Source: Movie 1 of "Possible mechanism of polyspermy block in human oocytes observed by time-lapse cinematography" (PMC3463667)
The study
The authors use a purpose-built culture chamber on an inverted microscope to film donated human oocytes by time-lapse cinematography after in vitro insemination. They re-examine these recordings to study how sperm behave at the zona pellucida (ZP) and the oocyte membrane.

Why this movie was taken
It is the general recording of one human oocyte in culture, which the authors later re-examined. Oocytes were inseminated with about 50,000 sperm each; cumulus cells were gently removed 1 h later, before filming. Single panel, Nomarski differential interference contrast, greyscale, no fluorescent marker and no drug treatment. Culture was at 37 °C in a 5 µl drop under CO2. By the methods, images were taken every 10 s for the first 2 h, then every 2 min, for about 40 h, so playback speed need not be uniform. The printed clock appears to read days:hours:minutes:seconds, from 0 to 1 day 16 h 38 min. No scale bar.

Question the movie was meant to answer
How do sperm and oocyte behave after insemination, what visible changes follow in the oocyte, and when?

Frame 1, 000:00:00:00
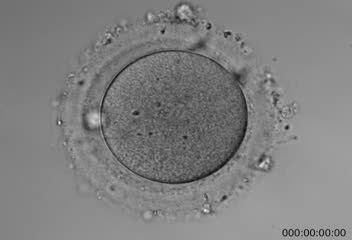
This is a human oocyte about an hour or more after insemination, when sperm must still cross its coats and fuse with it. The ooplasm, finely granular with a few dark inclusions, is bounded by a smooth oolemma. Around it lies the zona pellucida, a thick glycoprotein matrix, with only a narrow perivitelline space inside it. Remnants of cumulus cells, and probably some bound sperm, stud the zona's outer edge.

A mature oocyte normally waits in metaphase II, its spindle invisible here. From other work, a sperm that penetrates the zona binds the oolemma through IZUMO1–JUNO and fuses. Its PLCζ then triggers calcium oscillations, which drive cortical granule release, completion of meiosis with second polar body extrusion, and pronuclear formation. Granule release modifies the zona and, with changes at the oolemma, limits polyspermy. The recording probes when sperm arrive and which of these responses become visible.

At present the oocyte shows no sign of activation: no pronucleus or cleavage furrow is visible, and its outline is smooth. A blurred refractile body beside the oolemma, or one of the dark smudges on the opposite side, could be the first polar body, but none is sharp enough to confirm meiotic stage. A single frame cannot show whether a sperm has already fused.

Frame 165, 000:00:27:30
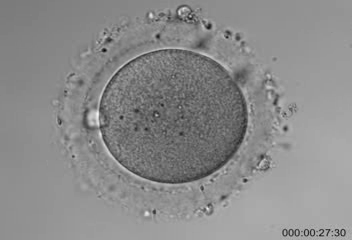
Sperm are working through the zona from different sides while the oocyte stays quiescent. The lower body is an oval head trailing a thin flagellum outward, which identifies it as a sperm. If the oocyte is of typical diameter, its head moves about 7 µm inward in the first 18 minutes, then pauses near the zona's inner edge. The upper body also trails a filament. It advances about 6 µm in the first quarter of an hour, then almost stops.

A third small head enters the outer zona on the flank opposite the lower sperm. From about 0:10 it travels obliquely inward at a steady 0.6 µm per minute, and is still moving at 0:27. Three heads moving at different times and in different directions cannot be drift of the whole oocyte. From other work, acrosome-reacted sperm cross the zona mainly by flagellar thrust.

No sperm has reached the oolemma, so the one near the inner edge leads. The ooplasm's inclusions come in and out of view, mostly through a slight focus change. No second polar body, pronucleus or cortical deformation appears. The refractile body stays beside the oolemma, its identity unresolved.

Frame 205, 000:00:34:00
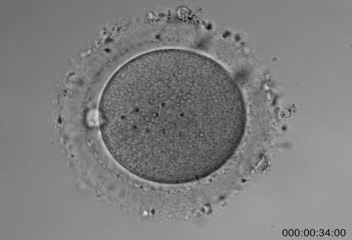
The leading sperm has reached the oocyte, and almost at once the sperm travelling on the opposite flank stops. The leading head sits near the zona's inner edge until about 0:29. It then covers roughly 8 µm in two and a half minutes and meets the oolemma at about 0:31, ending as a dark streak at the oocyte's edge. The jump from a standstill to about 3 µm per minute suggests that it broke free of the zona matrix and swam across the narrow perivitelline space.

The following sperm keeps its pace of about 0.6 µm per minute until about 0:32, within roughly a minute of that contact. It then stays put in the zona, more than 100 µm from the contact site. A signal from the oocyte that blocks zona penetration is possible, but one coincidence cannot prove it. The upper sperm had already stalled about a quarter of an hour earlier, so sperm can also stop without such a signal.

Contact probably lets IZUMO1 on the sperm engage JUNO on the oolemma, but DIC cannot separate touching from binding or fusion. The oolemma stays smooth, with no second polar body or pronucleus, as expected so soon.

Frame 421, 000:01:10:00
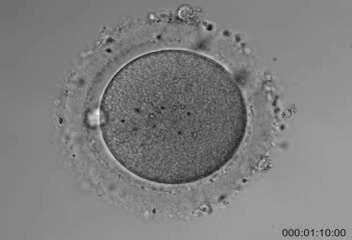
The oocyte is probably taking in the leading sperm, although fusion itself cannot be seen. The dark streak at the oolemma persists for at least six minutes, then becomes hard to distinguish. Streaks and a tail-like filament show again at the same site at about 1:05 and fade by 1:10, so some of the earlier loss was focus, and at least the tail was probably still outside. From other work, a fused sperm soon stops moving and its head sinks into the cortex, where decondensing chromatin loses contrast.

The following sperm does not advance again during these 36 minutes; its speed is under one-tenth of its earlier pace. Cortical-granule release is the classic candidate for a zona block, and zonae of fertilized human oocytes are penetrated less often than unfertilized ones [PMC1712232]. In mice, however, zona hardening takes from 30 minutes to hours [PMC12894720], slow for a stop within about a minute of contact. Zinc release begins within minutes [PMC7155028], but is not visible here. Spent motility or trapping remains possible, and better suits the upper sperm, which stalled before contact.

The oocyte shows no second polar body, pronucleus or fertilization cone. The refractile body remains beside the oolemma.

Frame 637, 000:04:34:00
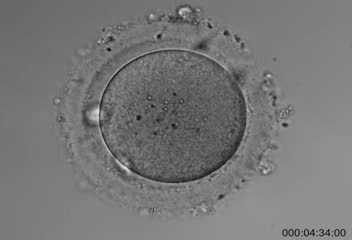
The oocyte has almost certainly been activated, which strengthens the inference that the sperm fused. Its cortex is smooth at 1:57. A small refractile bump appears by 2:03, about an hour and a half after sperm contact, on the same side as the presumed first polar body. It settles at the oolemma and persists, though less conspicuously, at 4:34. This is probably the second polar body: sperm-triggered calcium signals end metaphase II arrest, and the spindle expels one chromatid set.

A broader clear bulge, about 20 µm across, starts to form at about 2:33 in the lower cortex, within roughly 15 µm of where the sperm made contact. It is largest between about 3:25 and 4:00, then subsides within about 12 minutes and is gone by 4:16. Its place and transience suggest a fertilization cone, an actin-rich swelling over the incorporated sperm head. Such cones have been reported in human zygotes a few hours after insemination, apparently at low frequency [PMC6814755]. Neither body's DNA is labelled, so the identities are not proven.

Ooplasmic inclusions look more clustered by 4:34, perhaps reflecting early cytoskeletal reorganization, but focus contributes. No pronucleus is visible yet. Both stalled sperm remain in the zona.

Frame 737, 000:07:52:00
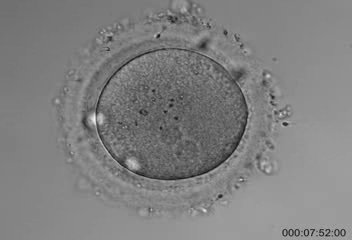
The oocyte has become a zygote and is building its two pronuclei, the strongest evidence so far that a sperm fused and meiosis finished. One faint round outline can be made out at about 5:46–6:10, on the side of the presumed second polar body. A second lies beside it from about 6:22, and both are plainer by 6:40. From other work, falling CDK1 and MAPK activity lets envelopes form around the maternal chromosomes and the decondensing sperm chromatin. Two pronuclei fit entry by one sperm. The first to show may be the maternal one, since it lies nearer the presumed second polar body, but DIC cannot decide.

By 7:52 the pair has travelled together, side by side, across the lower half of the zygote without yet moving inward to its centre. Dynein acting along the sperm aster's microtubules could carry them. The dark inclusions shift toward one side, then regroup beside the pronuclei, possibly on the same microtubules, although focus contributes.

The lower refractile body changes from a flattened lens to a rounded form overlapping the oocyte, consistent with a polar body settling over or under its edge. Both stalled sperm remain in the zona.

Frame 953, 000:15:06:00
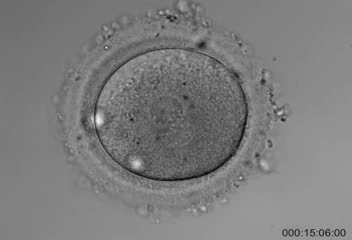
The zygote is bringing its pronuclei to its centre and reorganizing its cytoplasm around them. The pair is still off-centre at about 8:30 and can be followed inward. One enlarged pronucleus lies near the centre by about 11:05, and a second fainter outline abuts it by 13:53 and 15:06. From other work, dynein draws pronuclei along microtubules from the sperm centrosome, while nuclear import enlarges them. Small bodies, probably nucleolar precursors, gather near the interface by 15:06, as in human zygotes where chromatin polarizes toward the facing surfaces.

The granular ooplasm withdraws from the upper cortex over the same period. Clearing begins between about 8:00 and 8:40, is strongest at about 10:40–12:00, and persists. This is the cytoplasmic halo of human zygotes, read as microtubule-based movement of organelles toward the centre, and it usually appears opposite the male pronucleus [PMC8620661]. Here it lies opposite the presumed sperm entry side. Its timing with pronuclear centring suggests that one microtubule array serves both. The dark inclusions spread to flank the pronuclei, perhaps displaced by them.

Both presumed polar bodies remain. The pronuclear envelopes persist and no furrow appears, so the zygote is probably in S or G2 phase.

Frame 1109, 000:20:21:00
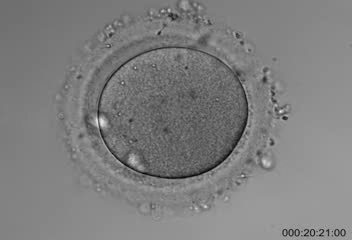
The zygote has broken down its pronuclear envelopes and entered its first mitosis. Two abutting pronuclei remain distinguishable from 16:00 to 19:39. The sharper one has a crisp rim and nucleolar precursors, several near its partner, at 17:44 and 18:38. Its rim blurs by 19:45, and both pronuclei and their precursors are gone at 19:51. Dark inclusions beside them stay visible throughout, so this loss within about 12 minutes is real breakdown rather than a focus change. From other work, CDK1–cyclin B phosphorylates lamins and pore proteins, dismantling the envelopes and nucleoli. Parental chromosomes then condense and are captured by spindle microtubules, unseen here.

The clear upper rim has been fading since about 17:00 and is lost by about 20:00, while the ooplasm becomes uniformly fine-grained. The cortex therefore refills partly before and finally as the envelopes break down. Organelles probably redisperse as the interphase microtubule array gives way to the spindle. No furrow has appeared by 20:21.

Both stalled sperm are still in the zona. The upper one keeps its outward-trailing flagellum, as it has since the first minutes, which confirms a sperm that never got through.

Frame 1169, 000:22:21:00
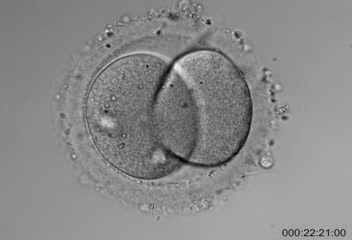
The zygote has completed the visible part of its first mitotic division, becoming a two-cell embryo. This confirms that the loss of both pronuclei by 20:21 was real envelope breakdown. For the next 84 minutes it stays round while the spindle presumably captures and aligns the parental chromosomes. Two faint dark patches flank a smoother central zone by 21:45, perhaps organelles around a spindle, but DIC does not resolve it.

At 22:03 the cell is slightly elongated and flatter along its upper flank, suggesting anaphase. By 22:21 two blastomeres are present, so most of the furrowing took under 18 minutes. From other work, the anaphase spindle activates RhoA at the equator, and an actomyosin ring cinches the membrane inward. The blastomeres overlap in projection, so the division plane is tilted, and their apparent sizes cannot establish unequal division. Abscission is also unresolved.

No daughter nuclei are visible yet. The presumed polar bodies now overlie one blastomere, the lower near the cleft, probably shifted as the cells rearranged. The zona holds the pair together.

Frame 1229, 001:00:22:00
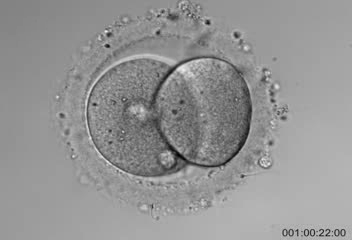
The new blastomeres are settling against each other, as expected in early interphase. Most of the rearrangement comes within the first hour after furrowing. Their overlap narrows by 22:45, widens again by 23:21, and then barely changes. The pair also becomes slightly shorter and rounder, leaving more perivitelline space above it. Relaxing mitotic cortical tension and growing cell–cell adhesion probably contribute, along with some rotation within the zona. No second furrow forms.

The small refractile bodies move as the cells reseat. The lower one lies in the cleft at 22:45, looks two-lobed at 23:03, and appears round again by 23:45; it may be a polar body beginning to fragment. The paler body over the left blastomere slides from that cell's outer edge toward the contact within about an hour, blurring as it leaves focus and brightening again. It can be followed back to the body beside the oolemma before cleavage, so it is probably the first polar body carried along by the moving surface, rather than a daughter nucleus.

Neither blastomere shows a definite nucleus, so nuclear reassembly remains inferred. Dark inclusions persist near the contact.

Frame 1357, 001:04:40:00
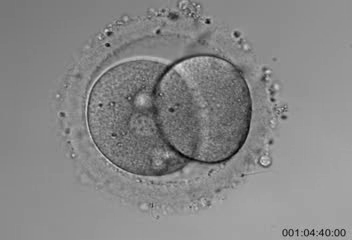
The two-cell embryo is in interphase, and at least one blastomere has rebuilt its nucleus. No nuclear outline is clear at 1:52 on day two, but by 2:28 a faint round area with several small dark bodies, probably nucleolar precursors, lies near the cell contact in the left blastomere. It persists and is more distinct by 4:40. From other work, falling CDK1 activity lets membranes enclose the chromosomes soon after anaphase; nuclear import then swells the nucleus, so it probably became visible well after it formed. DNA replication may be under way unseen.

The pale body remains bright and separate beside this nucleus, without a rim or nucleoli of its own, which suits a polar body lying over the cell. The right blastomere shows only a hint of a round outline near its middle by about 4:00, too faint to be sure of, partly because the neighbour's edge crosses it.

The lower refractile body elongates by 1:04, then looks lobed and irregular, consistent with a fragmenting polar body. The blastomeres barely move, and no new furrow forms.

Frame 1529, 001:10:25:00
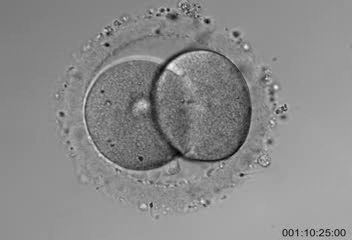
The left blastomere has finished interphase and entered its second mitosis. Its nucleus remains visible from 4:40 to 9:42, while the many small nucleolar precursors give way to fewer, larger, darker ones by 8:30, suggesting fusion, although focal plane affects how many are seen. The nucleus fades at 9:48 and is gone by 9:54, while nearby inclusions stay in view, and the blastomere looks rounder. From other work, CDK1–cyclin B dismantles the envelope and nucleoli, while actomyosin tension rounds the cell. About eleven and a half hours since first cleavage fits a human two-cell cycle. No furrow is visible.

The right blastomere also has a nucleus, very probably. A faint round outline persists near its middle from about 5:20 to 9:25, best seen at about 8:20. It breaks into indistinct dark patches after about 9:40 and cannot be followed to 10:25, so this cell may be entering mitosis too, but the neighbour's edge crosses the spot and the time of loss is uncertain.

The pale polar body persists over the left cell. The lower, lobed body changes shape repeatedly, then is lost from over the blastomere; a pale body now lies outside the cleft, probably the same polar body displaced as the cells rounded.

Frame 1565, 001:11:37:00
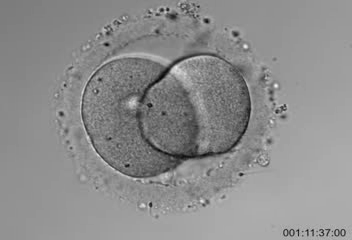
The left blastomere is in mitosis and its partner, possibly also in mitosis, is draping over it. The right blastomere changes from slightly tall to elongated across the left one, while its far edge stays nearly fixed. The change is gradual. A flattening and small kinks appear along its lower edge by 10:49, and its upper flank straightens, then becomes clearly concave by 11:25–11:37. This takes about an hour, against under 18 minutes for most of the first furrow, and the concavity lies where the two outlines cross. A cell spreading over its neighbour within the zona therefore fits better than a cleavage furrow, although anaphase elongation cannot be excluded. The pale band across the cell is probably the neighbour's edge seen through it.

The left blastomere shows neither nucleus nor furrow. The nucleus's continued absence supports mitosis; the first division also took over two hours from envelope loss to cleavage. Its outline expands slightly downward, perhaps from reseating. Dark inclusions gather in the overlap, though focus may reveal some. The pale presumed polar body persists, now touching the advancing right blastomere's outline.

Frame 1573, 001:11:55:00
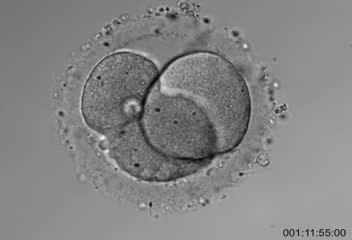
The left blastomere is now dividing, which confirms that the loss of its nucleus was entry into mitosis, about two hours earlier. Its outline is still smooth at 11:43. By 11:49 it is longer, with a notch in its outer flank, and by 11:55 a cleft runs from that notch toward the right blastomere. A matching kink in its edge, seen through its neighbour, shows constriction from both sides. Most visible ingression therefore takes about 12 minutes, as fast as the first cleavage; anaphase signals are probably driving an actomyosin ring across the spindle midzone. The embryo is becoming three-celled, although complete separation is not resolved.

The right blastomere's concavity smooths out and the cell rounds up as its neighbour changes shape beneath it, which supports draping over a furrow of its own. Its rounding could still reflect mitosis, slightly later than its sister's.

Small vesicle-like bodies appear beside the notch and along the lower edge, perhaps cortical blebs, fragments or displaced polar-body pieces. The pale body now looks ring-like, partly through focus.

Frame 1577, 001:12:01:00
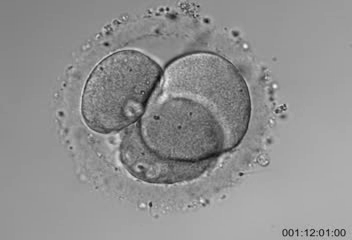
The left blastomere has essentially completed cytokinesis, making this a three-cell embryo. Within six minutes the incomplete cleft becomes two closed, rounded outlines, with a gap opening where the notch had been. The lower daughter withdraws from the cleft, and its far edge, seen through the right blastomere, loses its kinked corner. The actomyosin ring has probably closed, with cortical tension rounding each daughter. Any remaining midbody bridge would be hidden here, so abscission is unproven.

The upper daughter now presses against the right blastomere along a straighter boundary, suggesting reseating within the zona, perhaps with some adhesion. The right blastomere stays round and unfurrowed. Asynchronous second cleavage is common in human embryos, but its mitotic state remains unclear.

The vesicle at the notch stays outside both daughters as they retract, favouring an extracellular fragment or polar-body piece. Ring-like bodies appear clearer over the lower daughter; they could be vacuoles or overlying fragments, with focus contributing. No daughter nucleus is definite, as expected so soon after division.

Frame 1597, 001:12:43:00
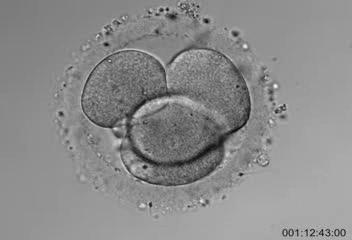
The right blastomere has now cleaved, about 45 minutes after its sister, so the embryo appears to be at the four-cell stage. Its rounding in my previous notes was therefore probably mitotic. Its lower edge becomes slightly wavy from 12:07, but distinct indentations appear on opposite flanks only by 12:37. By 12:43 an upper daughter abuts the left cell and a separate oval daughter lies over the lower cell. Most ingression again takes roughly 6–12 minutes, fitting rapid actomyosin ring closure after anaphase. Part of the new boundary is hidden by overlap, so abscission is unproven. The lag suggests that the sister cells control mitotic entry independently, each with its own CDK1 activation.

The upper left daughter fills out toward the new cell as the four reseat, while the zona keeps them packed. The ring-like body over it slides to its lower edge and ends among vesicles in the cleft, favouring an overlying polar body or fragment over a vacuole. No daughter nucleus is definite.

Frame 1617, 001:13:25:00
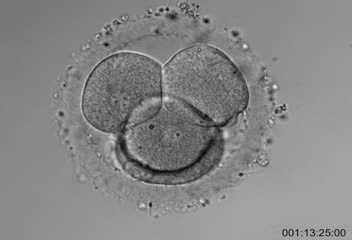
The four-cell embryo has finished its visible second cleavages and is settling into close packing. The two daughters of the right blastomere round apart mostly within the first 12 minutes, and the central one changes from a wide oval to nearly round as it spreads farther over the lower cell. The upper pair's curved boundary straightens and lengthens more gradually, consistent with mitotic cortical tension relaxing and similar tensions balancing across an adhesive contact. Three cells meeting above a fourth suggests a roughly tetrahedral arrangement held by the zona. This is reseating rather than compaction, which normally comes later in human embryos.

The upper right daughter's lower edge becomes scalloped from about 13:07 and clearly indented by 13:25, near the former furrow. Cortical blebbing or early fragmentation is likely, but no fragment visibly detaches.

Small bodies gather in the upper left cell from about 13:01, possibly nucleolar precursors in a reforming nucleus, though no envelope is resolved. Pale patches in the upper right daughter come and go, so they are not secure nuclei.

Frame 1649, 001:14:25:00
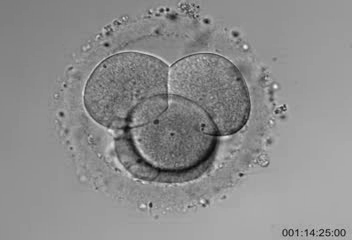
The four-cell embryo is settling into interphase, and the upper right blastomere is smoothing its cortex after division. Its scalloped lower edge is shallower within six minutes and rounded by 13:43, with no fragment seen to detach. This makes the early fragmentation I suggested less likely; transient blebs or membrane folds left by the furrow fit better, probably retracted as cortical actin reassembled beneath the membrane.

The same cell then settles more gradually toward the lower pair, while the upper left cell broadens into the space and their contact shifts sideways without clearly lengthening. Relaxing cortical tension and balancing contact forces within the zona probably drive this, rather than compaction, since the outlines stay distinct.

In the upper left cell, a cluster of small dark bodies within a faint round area is clearest at 14:07. These are probably nucleolar precursors in a re-formed nucleus, strengthening the earlier suggestion, although the area fades again by 14:25, probably with focus. The other nuclei remain unresolved, and no new furrow appears.

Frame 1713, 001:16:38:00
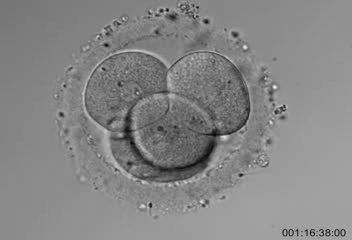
The embryo ends the recording at the four-cell stage, in interphase, and the upper left blastomere has very probably rebuilt its nucleus. A round area holding several small bodies is visible there at 14:49, blurs as the focal plane varies, and returns as a faint rim by 16:38, about four and a half hours after that cell formed. This supports the bodies being nucleolar precursors, with nuclear import probably enlarging the nucleus. DNA replication may be under way unseen. Dark bodies in the central cell shift and regroup without a resolved envelope, so its nucleus, like the others, remains uncertain.

The central blastomere slowly changes from nearly round to slightly flattened along the side overlapping the upper right cell, consistent with low interphase cortical tension and continued reseating. The outlines stay distinct, without compaction or new furrows. At this stage, from other work, maternal transcripts still largely drive development, with major genome activation following at about four to eight cells. The two stalled sperm still lie within the zona where they stopped on the first day.

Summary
Fertilization restarts an arrested oocyte, then the zygote divides without growing inside its zona. Here a sperm with a visible tail paused at the inner zona, crossed the perivitelline space and met the oolemma at about 0:31. A second sperm advancing through the zona on the opposite flank stopped at about 0:32 and never moved on; a third had already stalled by about 0:15. The oocyte then formed a small surface body, probably the second polar body, by 2:03, and a transient bulge near the contact site, probably a fertilization cone, from about 2:33 to 4:10. Two pronuclei were visible by about 6:22. From about 8:30 they moved to the centre while granular ooplasm withdrew from part of the cortex, and they vanished between 19:39 and 19:51, marking mitotic entry. First cleavage followed at 22:03–22:21. Nuclei re-formed in the two-cell embryo; the left one, seen from day 1 2:28, was lost by 9:54. That cell cleaved at 11:49–12:01 and its sister at about 12:37–12:43, leaving four cells, apparently in interphase and without compaction, at 16:38. From other work, sperm PLCζ and calcium oscillations start this sequence, and CDK1 activity governs the nuclear cycles; none of these was visible.

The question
The movie answers most of it. It times the leading sperm's contact (0:31), the following sperm's stop (about 0:32), pronuclei (6:22), their loss (19:51), first cleavage (22:03–22:21) and second cleavages (day 1 11:49–12:43). Two pronuclei make fusion by one sperm very likely, and no other sperm is seen to reach the oolemma, but binding and fusion cannot be separated, and I cannot prove that this was the fertilizing sperm. The second polar body (2:03) and fertilization cone (2:33–4:10) are probable identifications. Why the following sperm stopped is not shown. Clock times start an hour or more after insemination. One oocyte cannot establish typical timing.

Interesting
First, the following sperm's speed fell from about 0.6 µm per minute to almost nothing within roughly a minute of the leading sperm's contact, more than 100 µm away. In two other oocytes filmed for this study, a following sperm also stopped at about the time the leading one attached, so a fast block to zona penetration is plausible. In mice, zona hardening takes 30 minutes or more [PMC12894720], so something quicker may act. I am confident of the timing, not of the cause: the films were selected, and the third sperm stalled before any contact. Image calcium, zinc and cortical-granule release alongside tracked sperm heads and tails, and test oocytes in which activation is blocked.

Second, the upper cortex cleared of granules from about 8:30, most at 10:40–12:00, as the pronuclei centred, and refilled by about 20:00, around envelope breakdown. Such halos are read as microtubule-based inward transport and usually form opposite the male pronucleus [PMC8620661]; here the halo lay opposite the presumed entry site. I am sure of the clearing, less of the cause. Label mitochondria, take z-stacks and inhibit dynein or depolymerize microtubules.

Third, sister blastomeres cleaved about 45 minutes apart, suggesting independent mitotic clocks, perhaps set by unequal inheritance or DNA-replication timing. I am confident of the lag, but it may be ordinary variation. Measure volumes in 3D and follow CDK1 and replication reporters in many embryos.

